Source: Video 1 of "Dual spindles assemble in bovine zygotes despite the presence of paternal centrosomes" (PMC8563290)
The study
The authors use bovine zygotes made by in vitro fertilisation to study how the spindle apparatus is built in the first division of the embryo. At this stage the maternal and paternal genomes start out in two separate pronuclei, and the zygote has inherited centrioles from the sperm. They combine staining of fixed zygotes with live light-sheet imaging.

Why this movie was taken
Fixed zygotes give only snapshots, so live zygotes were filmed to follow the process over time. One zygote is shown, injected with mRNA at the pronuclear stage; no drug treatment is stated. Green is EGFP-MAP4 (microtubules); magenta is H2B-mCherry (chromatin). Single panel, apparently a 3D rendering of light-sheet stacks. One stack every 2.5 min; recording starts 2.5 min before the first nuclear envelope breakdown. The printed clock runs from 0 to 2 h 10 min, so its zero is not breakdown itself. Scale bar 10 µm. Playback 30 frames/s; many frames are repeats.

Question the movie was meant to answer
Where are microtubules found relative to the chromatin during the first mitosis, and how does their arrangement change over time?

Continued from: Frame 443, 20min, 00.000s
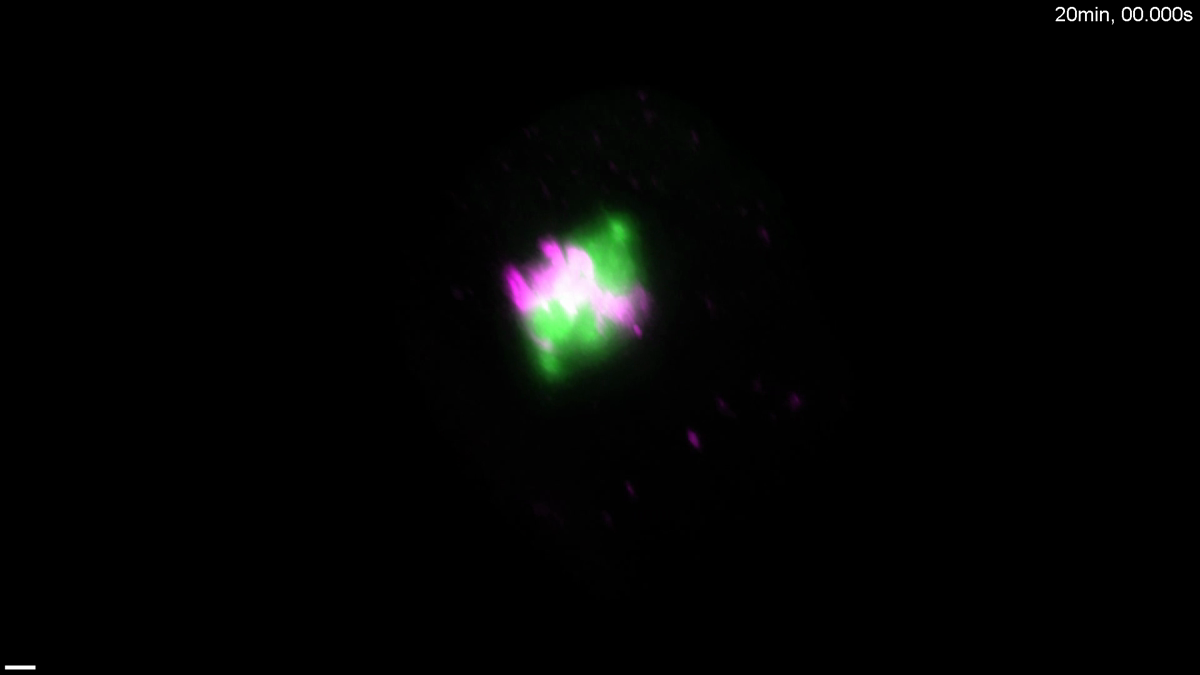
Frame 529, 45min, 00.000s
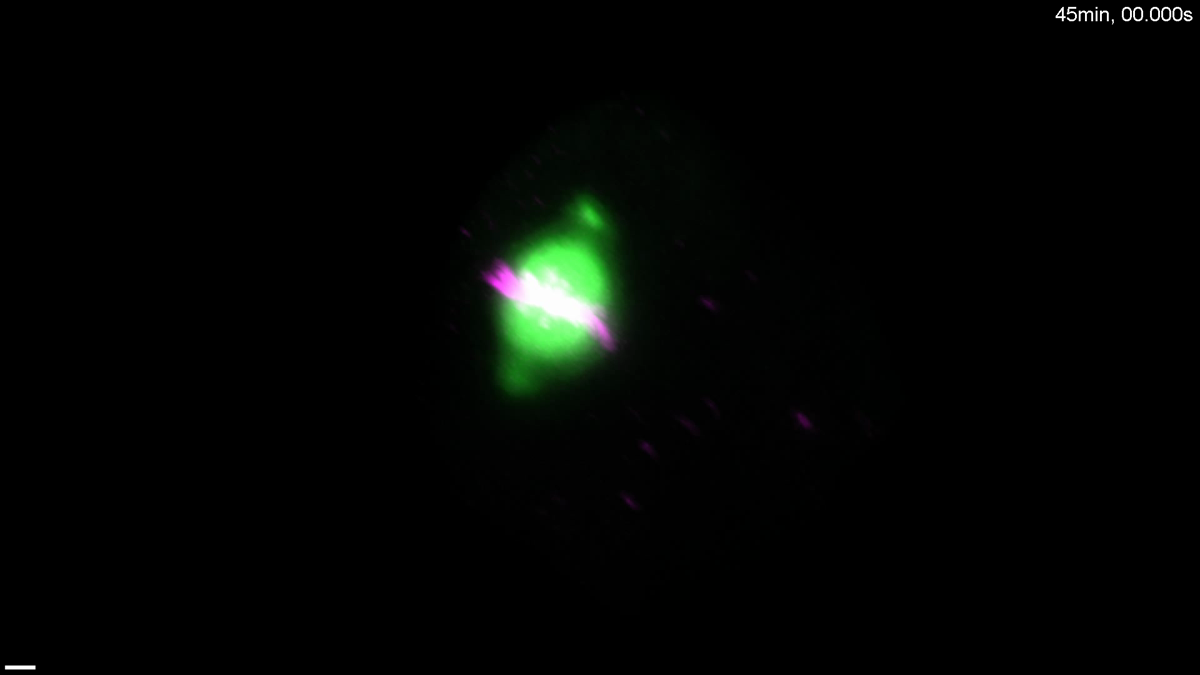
The zygote has brought both parental genomes onto one metaphase plate and finished joining their microtubules into one spindle. At 22.5 and 25 min the MAP4 array is still uneven, with a denser lobe on the partner's side; by 30 min it is a single rounded body. Most chromosome alignment happens over the same time: the two-lobed mass becomes one band and the partner's splayed fingers swing into its plane, then the band thins more slowly. This fits microtubules from both poles now balancing most chromosomes. A faint piece remains in one spindle half at 37.5 min but is not distinct at 45 min, so it may have congressed. MAP4-poor chromosome ends still project at both plate edges, especially the partner's.

MAP4 becomes dense around the plate, while the two polar foci end up outside the spindle body, joined by fainter MAP4 and slightly farther apart than at 20 min. Probable centrosomes thus remain linked, but most microtubules do not converge tightly on them, suggesting substantial chromatin-promoted assembly and motor-driven sorting. Parental mixing remains unresolved, because H2B labels both genomes.

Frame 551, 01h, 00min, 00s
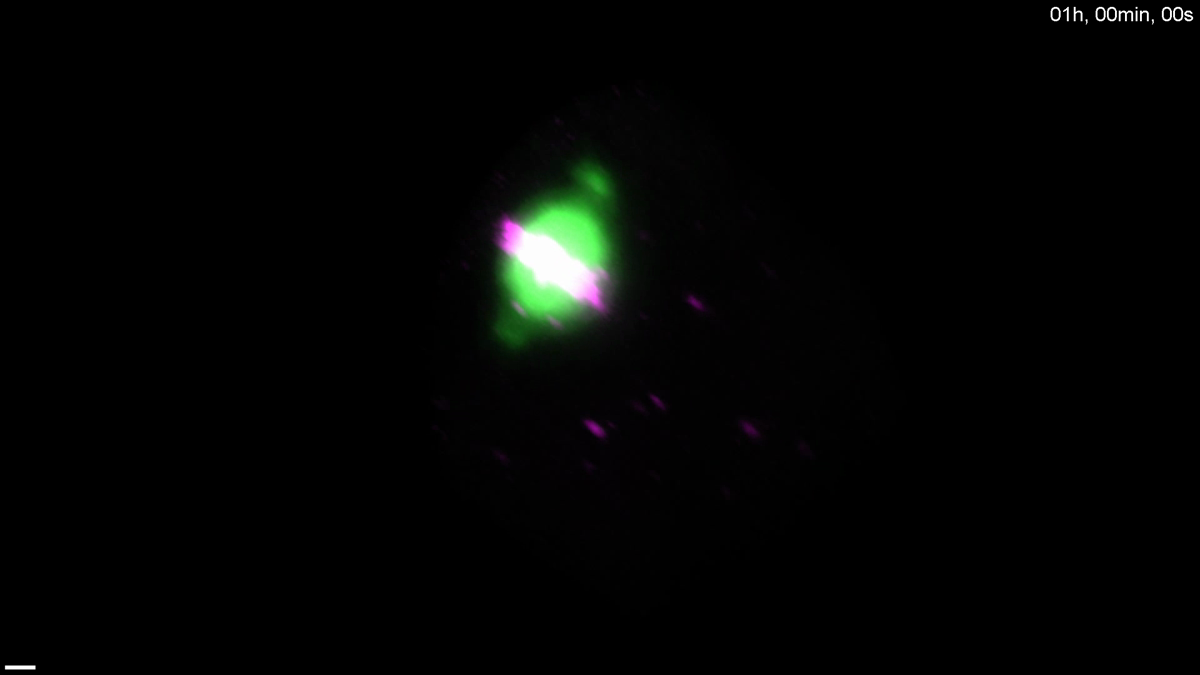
The zygote holds its shared spindle in metaphase: the chromosomes stay in one band between the MAP4-rich halves and no sister sets separate, about 30 min after most aligned. In other cells, unattached kinetochores delay anaphase through the spindle checkpoint, which may be happening here, but the markers cannot show it.

The band becomes shorter, thicker and more continuous, mostly after 55 min, as the MAP4-poor projecting ends draw in and blunt. Late alignment could cause this, although the plate also tilts, so a disc turning in view would look similar.

Small H2B pieces recur in the spindle half away from the stronger polar focus, and two lie near its edge at 1 h. They weaken the earlier inference that the last chromosome had congressed, but they resemble the cytoplasmic specks and may only overlap the spindle.

The polar foci stay outside the spindle body, about as far apart as before, and the stronger one fades. Probable centrosomes therefore remain weakly coupled to it rather than becoming the main microtubule gathering points.

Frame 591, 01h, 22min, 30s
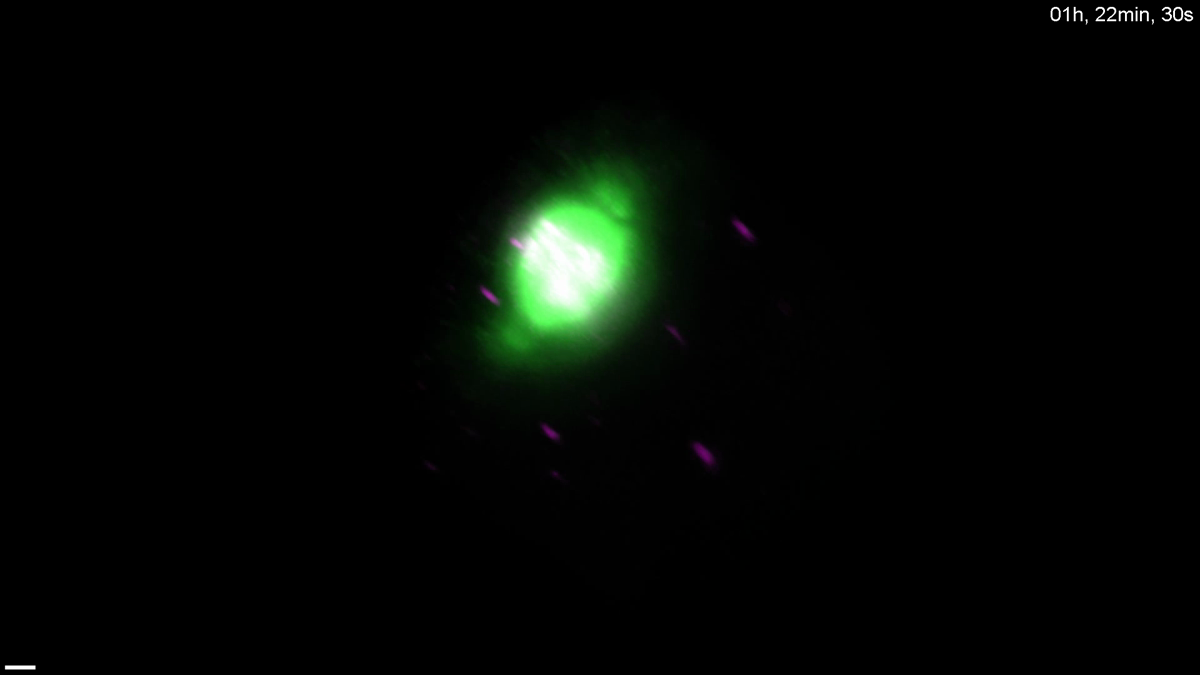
The zygote holds metaphase until 1 h 20 min, then probably enters anaphase within one 2.5 min step. Until then the plate compacts, and its MAP4-poor ends shorten until MAP4 overlies nearly all the chromatin, so the outlying chromosomes have probably drawn into the spindle. Brighter MAP4 could exaggerate that overlap.

By 1 h 22.5 min the single band has broadened along the pole-to-pole axis into a streaked mass, as expected if cohesin has been cleaved and sister chromatids are starting to part. Two sets are not yet resolved, so a sudden loosening or turning of the plate remains possible.

MAP4 changes in the same step: a haze with faint outward fibres spreads from both polar regions. In other embryos, falling Cdk1 activity at anaphase lets astral microtubules lengthen, which fits here. The polar foci, which I described as fading and weakly coupled, therefore probably remained active centrosomes whose asters now expand. Small H2B pieces still flank the spindle, but cannot be called lagging chromosomes.

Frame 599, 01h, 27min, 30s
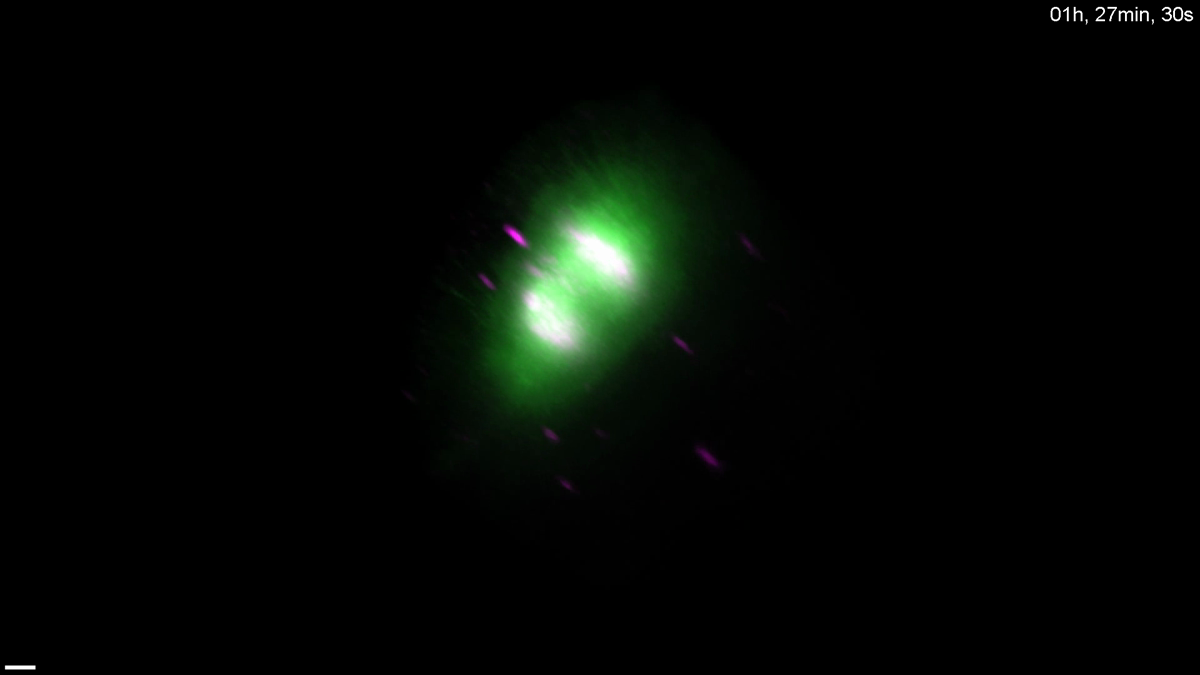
The zygote is in anaphase: it is pulling its replicated chromosomes into two sets. At 1 h 25 min the streaked mass is splitting across its middle, and by 1 h 27.5 min two compact H2B masses lie well apart along the spindle axis, ruling out the plate loosening or turning that I left open. Both parental genomes therefore probably divide together on one spindle, although H2B cannot show their share in each set.

The spindle is remodelling as the chromosomes move. Dense MAP4 loses its sharp rounded outline and the polar foci dissolve into broad haze, with fibres fanning outward beyond each set, strengthening the case for expanding asters. MAP4 also persists between the sets, as expected for midzone microtubules. Kinetochore-fibre shortening and pole separation could both contribute, but the poles can no longer be tracked.

Faint H2B streaks remain between the sets on one flank. Unlike the separate specks, they may be lagging chromosomes or trailing arms.

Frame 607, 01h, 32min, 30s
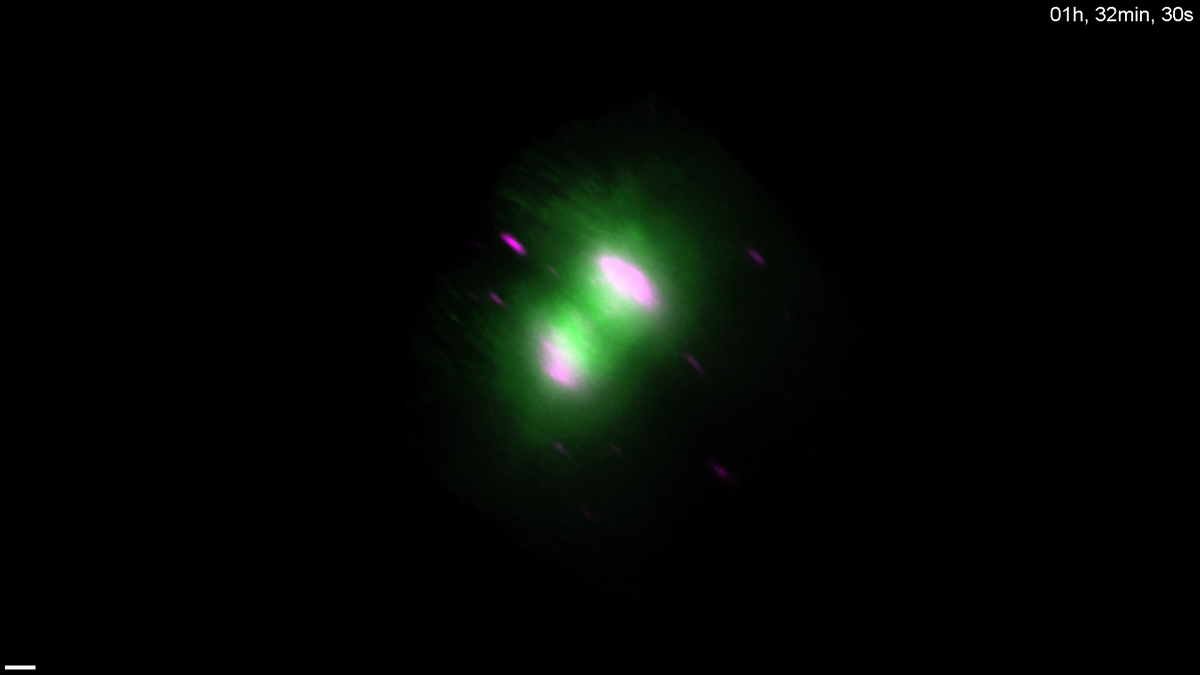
The zygote is in late anaphase, moving its two chromosome sets farther apart while its microtubules reorganise between and around them. The sets part from roughly 28 to 35 µm in projection over 5 min, more slowly than in their first separation, and each becomes a compact, smoother mass. This fits spindle elongation after most poleward movement, though the poles cannot be tracked to confirm it.

Most of the H2B streaks between the sets disappear, so they were probably trailing arms or late chromosomes that rejoined a set; a faint flank speck remains unresolved.

MAP4 thins over the chromatin and is now brightest on the inner face of each set, especially the smaller-looking one, with a dimmer centre between. This suggests kinetochore fibres disassembling while midzone bundles persist. Outward fibres reach farther toward the cell periphery. On one flank, midway between the sets, the outer limit of the MAP4-containing cytoplasm itself dents inward from about 1 h 30 min, reaching several micrometres by 1 h 32.5 min. This is probably the cleavage furrow starting, placed where the midzone and asters would direct it, although no membrane marker is present.

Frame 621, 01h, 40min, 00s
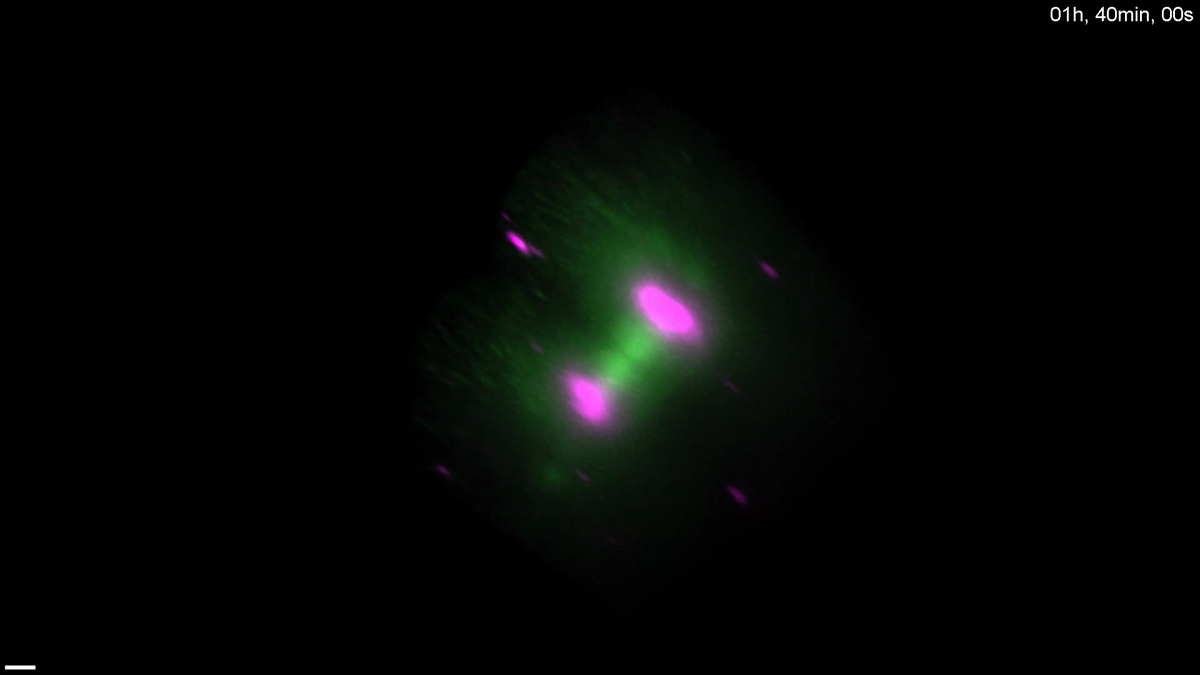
The zygote is passing from late anaphase towards telophase, dismantling most of its spindle while keeping a central bundle between the two chromosome sets. Their projected separation rises only from about 35 to 37 µm in 7.5 min and is almost flat until 1 h 37.5 min, so segregation nearly pauses here.

MAP4 fades steadily over the chromatin and its inner faces, leaving compact sets marked almost only by H2B. Kinetochore fibres have therefore probably disassembled; reforming envelopes could also exclude microtubules, but no envelope marker shows this and the sets have not clearly swollen.

Between the sets, the broad MAP4 zone narrows into a column crossed by a dim line, as expected of midzone bundles being compacted. This could prepare a midbody. The dent in the cytoplasm on one flank deepens to about 9 µm, as expected of an ingressing furrow gathering the midzone, though the membrane itself is unlabelled.

Fibres still reach the periphery, and a faint MAP4 focus emerges well beyond the smaller set, roughly along the division axis. It may be a centrosome, unmasked as the surrounding haze dims.

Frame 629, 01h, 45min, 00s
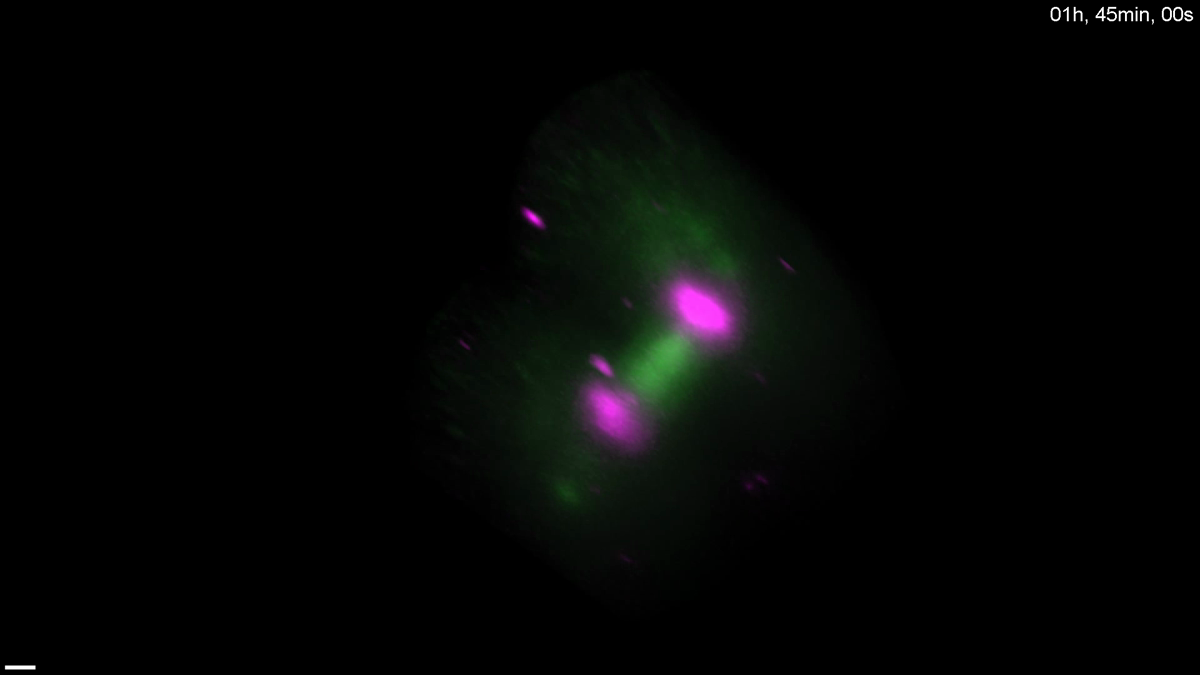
The zygote is in telophase and has resumed pushing or pulling its chromosome sets apart along a persistent central bundle. After the near-pause, their projected separation rises from about 37 to 44 µm in 5 min. MAP4 between the sets lengthens with them, consistent with midzone sliding, although aster pulling could contribute. The bundle becomes broader and its dim midline less distinct, so compaction towards a midbody is not yet established.

The set nearer the MAP4 focus becomes larger, dimmer and softer-edged, probably as its chromatin begins to decondense, though a change in depth could do the same. The focus sharpens and keeps its distance beyond that set, supporting a centrosome. Peripheral fibres fade, fitting weakening asters, while the dent in the flank deepens to about 14 µm, so the furrow is probably cutting inward from that side.

A small H2B body now sits by the softer set's inner edge. It could be an excluded chromosome, a future micronucleus, or a cytoplasmic speck that drifted there.

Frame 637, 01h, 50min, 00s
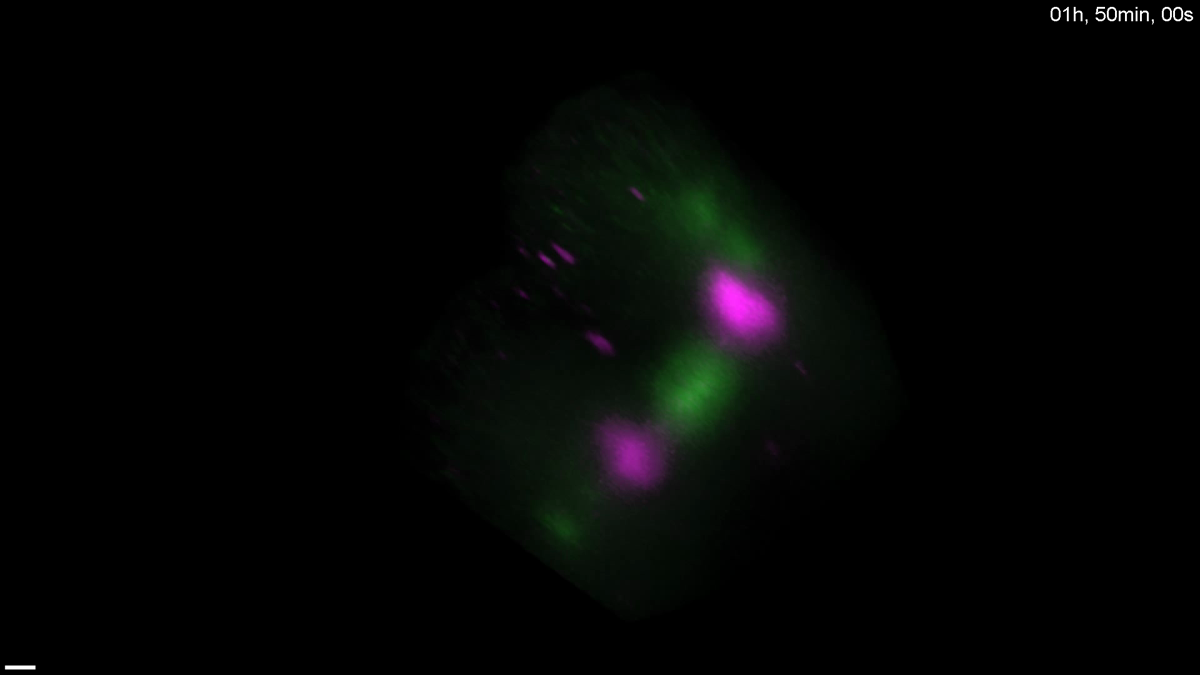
The zygote is driving its chromosome sets apart faster in telophase: projected separation rises from about 44 to 51 to 61 µm over 5 min. The central MAP4 bundle no longer keeps pace. It shortens relative to the gap, becomes a barrel brightest near its middle, and leaves dimmer zones beside each set, so my earlier picture of midzone sliding matching the separation weakens. Pulling by asters, probably through cortical or cytoplasmic dynein, now fits better, although midzone pushing may still contribute.

Two MAP4 foci in a row stand out beyond the brighter set, while a single focus continues to move ahead of the softer set. Probable centrosomes thus appear on both sides, and the pair may be a centrosome that has already split. The softer set becomes rounder and dimmer, and the other also broadens, consistent with decondensation and nuclear reassembly.

The small H2B body stays behind as the softer set departs, ending among specks near the notch. It is probably a cytoplasmic speck, though a stranded chromosome remains possible. The furrow stays about 14 µm deep on the notched flank, but the central bundle still crosses the gap, so division is not complete.

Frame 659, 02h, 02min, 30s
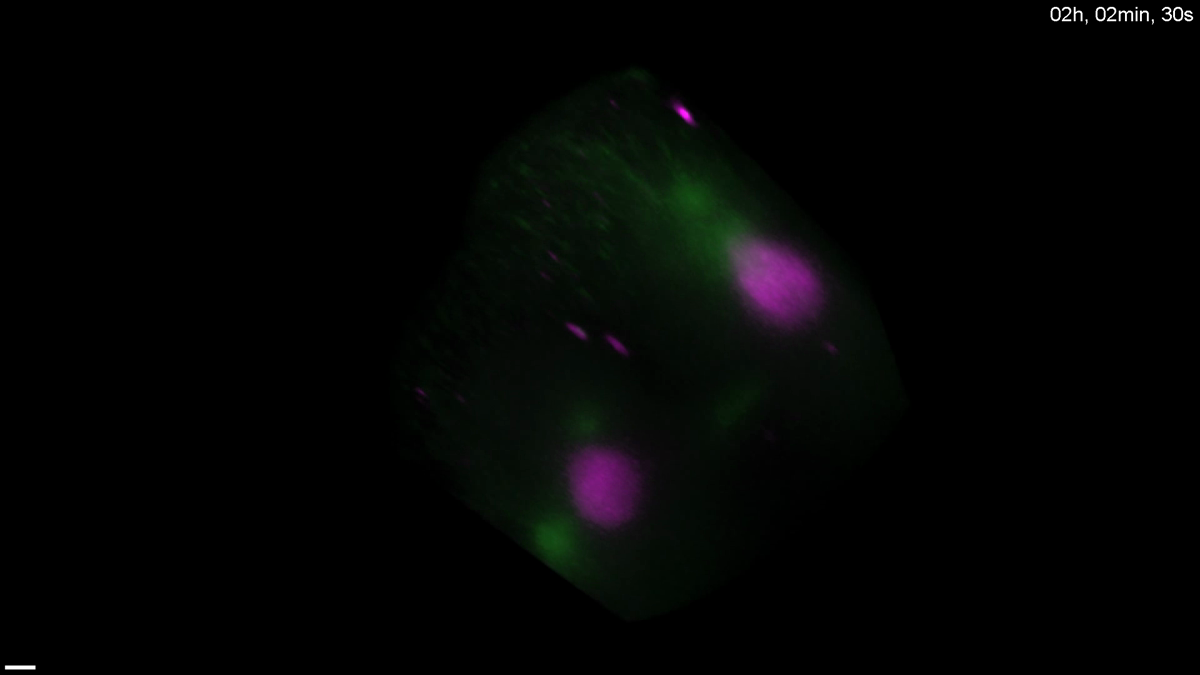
The zygote is finishing telophase: its chromosome sets are reforming as two nuclei while the spindle between them disappears. Projected separation rises from about 61 to 76 µm by 1 h 55 min, then slows to about 88 µm. The central bundle fades to a thin streak as this happens, so late separation probably depends mainly on pulling towards asters.

Both sets become larger, smoother and evenly dim in H2B, as expected for decondensation within reforming envelopes. The rounder nucleus moves towards the MAP4 focus ahead of it, and the other tapers into a MAP4 streak that contains two foci, so centrosomal microtubules probably draw both. A fainter focus appears on the rounder nucleus's inner side; centrosome splitting is one possibility, but centrioles are unlabelled.

The bundle remnant ends displaced away from the notched flank, consistent with furrowing mainly from that side, and MAP4-poor cytoplasm now separates the two nuclei on both sides of it. The outer notch becomes shallower, from about 14 to 6 µm. With a MAP4-poor boundary still between the nuclei, this fits daughters pressing together after ingression better than a relaxing furrow, but a membrane marker would be needed to confirm cytokinesis.

